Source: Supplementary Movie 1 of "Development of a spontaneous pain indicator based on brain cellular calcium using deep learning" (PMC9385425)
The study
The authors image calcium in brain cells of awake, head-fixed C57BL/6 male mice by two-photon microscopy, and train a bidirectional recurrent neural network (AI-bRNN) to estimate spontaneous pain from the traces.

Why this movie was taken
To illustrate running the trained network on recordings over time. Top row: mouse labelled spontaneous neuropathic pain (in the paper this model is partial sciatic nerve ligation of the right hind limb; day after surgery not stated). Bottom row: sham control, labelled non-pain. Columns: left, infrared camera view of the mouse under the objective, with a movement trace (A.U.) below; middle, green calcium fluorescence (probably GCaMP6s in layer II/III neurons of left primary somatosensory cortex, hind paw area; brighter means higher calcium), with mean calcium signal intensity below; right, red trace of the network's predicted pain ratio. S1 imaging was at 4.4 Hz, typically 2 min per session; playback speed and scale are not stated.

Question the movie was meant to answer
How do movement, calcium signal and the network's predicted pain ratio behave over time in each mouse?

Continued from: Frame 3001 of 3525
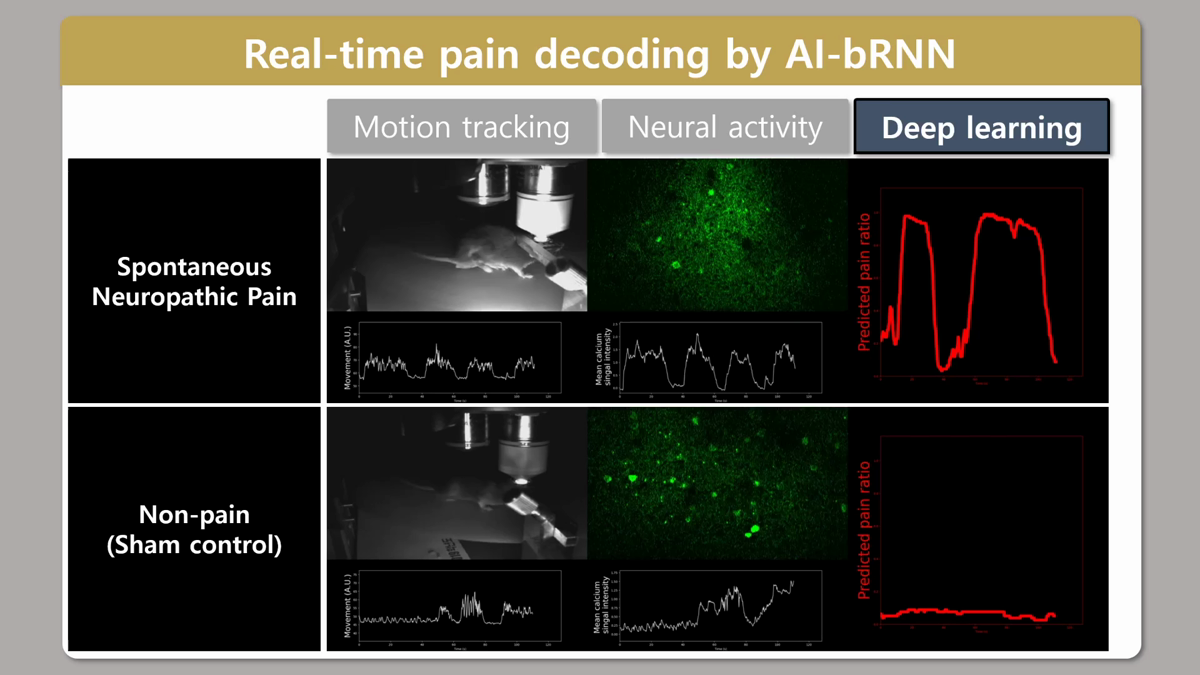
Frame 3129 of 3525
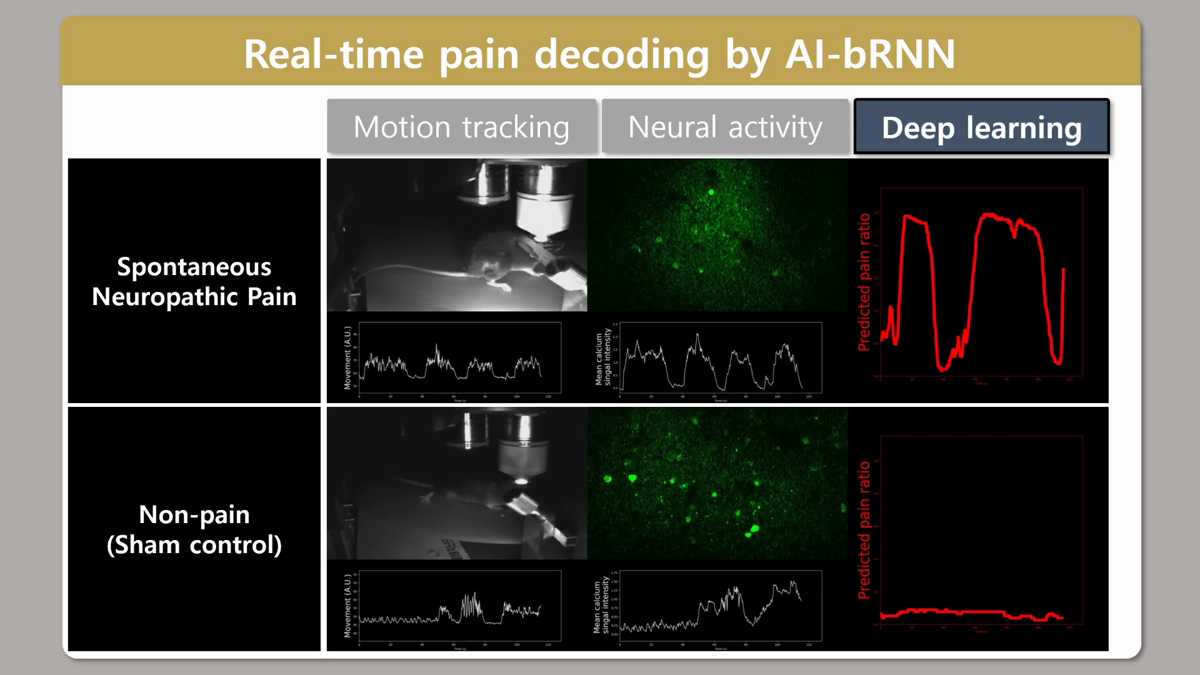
Layer II/III neurons in the injured mouse are ending their fourth active episode, according to the trace. Mean calcium drops steeply from about 0.8 to near zero, and movement returns to near baseline as the mouse draws in its stretched body and then holds still. The shared drive behind both, whether arousal, motor or pain-related, has probably faded. The imaged neuropil only flickers around its quiet level and the lower ring-shaped soma fades, while the vessel gap stays in view, so the image supports the decline only loosely.

The pain score stays low through most of this fall, then leaps from about 0.1 to about 0.65 within a few seconds. This is the third large jump to come as calcium falls from a peak or a sustained episode, which strengthens the idea that the network scores recent activity rather than the present state. It does not show that pain begins as S1 quiets.

In the sham mouse, calcium falls by about a third from its high, to about 0.95, while movement stays raised, and the score remains at or below 0.1.

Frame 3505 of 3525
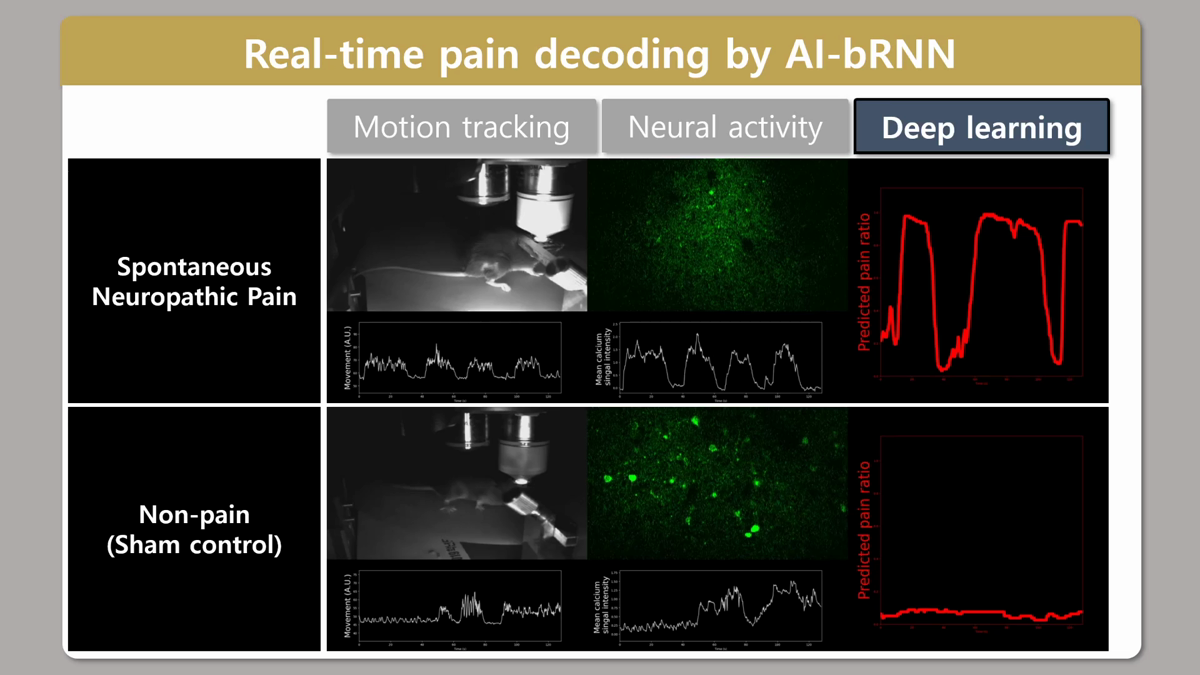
Layer II/III neurons in the injured mouse settle into another quiet state. Mean calcium stays near 0 to 0.1 until the trace ends, and the neuropil and brightest soma flicker before becoming dimmer around the unchanged vessel gap. The mouse mostly holds still, with only small, brief movements above baseline, so shared drive is probably low. Yet the pain score completes its jump to about 0.95 and plateaus there: neither ongoing movement nor high S1 calcium is needed for a high score.

The sham mouse stays mobile, and its calcium dips to about 0.75, recovers to about 1.2, then slips to about 0.8. Ring-shaped somata emerge as small bright spots fade without any lateral shift, so these cells may be changing their firing, or the depth may have changed slightly. Its score remains at or below 0.1 despite greater movement and calcium.

I earlier leaned on recent history, but a bidirectional network can also use later activity within its window, so display timing may create part of the lag. With one mouse per group, the movie shows separation of these recordings, not proof that the score tracks felt pain.

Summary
Layer II/III neurons in S1 combine hind-paw input with movement and arousal signals, and their firing brightens the calcium indicator. Times are approximate, read from the trace axes.

In the injured mouse, S1 alternated between active and quiet states. Mean calcium was raised at about 2–31, 40–62, 67–86 and 97–114 s, with movement following each rise by about a second and staying up for most of the episode. Shared input probably drives them, from ectopic afferents, arousal, movement-related signals or a mixture. The pain score was high at about 13–31 s, collapsed by 38 s, stayed high from about 61 to 101 s, dropped to near 0.1, and jumped again near 115 s as calcium fell. It held there to the end in a nearly still animal with quiet S1.

In the sham mouse, S1 was quiet until about 49 s. Calcium then rose with movement, dipped near 84 s, and reached about 1.5 near 110 s. The score stayed at 0.1 or lower.

The images match these traces only in part. The injured field brightens clearly at about 2–9, 46–55 and 66–81 s, but not during most of the first episode, the start of the second or any of the fourth, and the sham field does not follow its trace. The trace may come from selected cells. During stepping, two sets of cells replace each other, which suggests small depth shifts and limits conclusions about single cells.

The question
The movie answers this partly. It clearly shows how the traces behave. In the injured mouse, calcium and movement rise and fall closely together, while the score swings between near 0 and near 1 with variable timing, sometimes opposite to calcium (frames 1033, 1849, 3001, 3129, 3505). In the sham mouse, movement and calcium both rise, but the score stays low (frames 1585, 2185, 3505). Neither momentary movement nor mean calcium therefore explains the score. The movie does not show whether the score tracks felt pain: there is one mouse per group, no independent pain measure, and the network's window and display timing are not given.

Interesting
First, the injured S1 entered active states about every 26–39 s. This could reflect bursts of ectopic afferent firing or slow arousal cycles with movement. I am confident of the cycling in this trace, but not that injury causes it, nor that it filled the imaged field each time. Longer recordings in more mice, with pupil tracking and local block of the injured nerve, could separate these causes.

Second, calcium rose before movement in all four injured episodes, by about a second, and in the sham mouse too, once by about five seconds (frames 225, 1337, 1513, 1897–1961 and 2673). Arousal or movement preparation could explain this without pain, although in other work running hyperpolarised whisker S1 rather than exciting it [PMC5883328], so hind-paw S1 would have to differ. I am fairly sure of the order in the traces, less so of its cause, because image and trace often disagree. Synchronised limb muscle recording, pupil measurement and many aligned bouts would test it.

Third, the score stayed high while the injured S1 was quiet (frame 3505), and its falls trailed calcium by about 4 s once and about 20 s another time. A few neurons may carry a pattern that the mean hides, or the network may be using earlier or later activity. I am sure of the mismatch and unsure of its cause. Single-cell traces corrected for motion, time-shuffled or masked inputs, and an analgesic with an independent pain test would help.

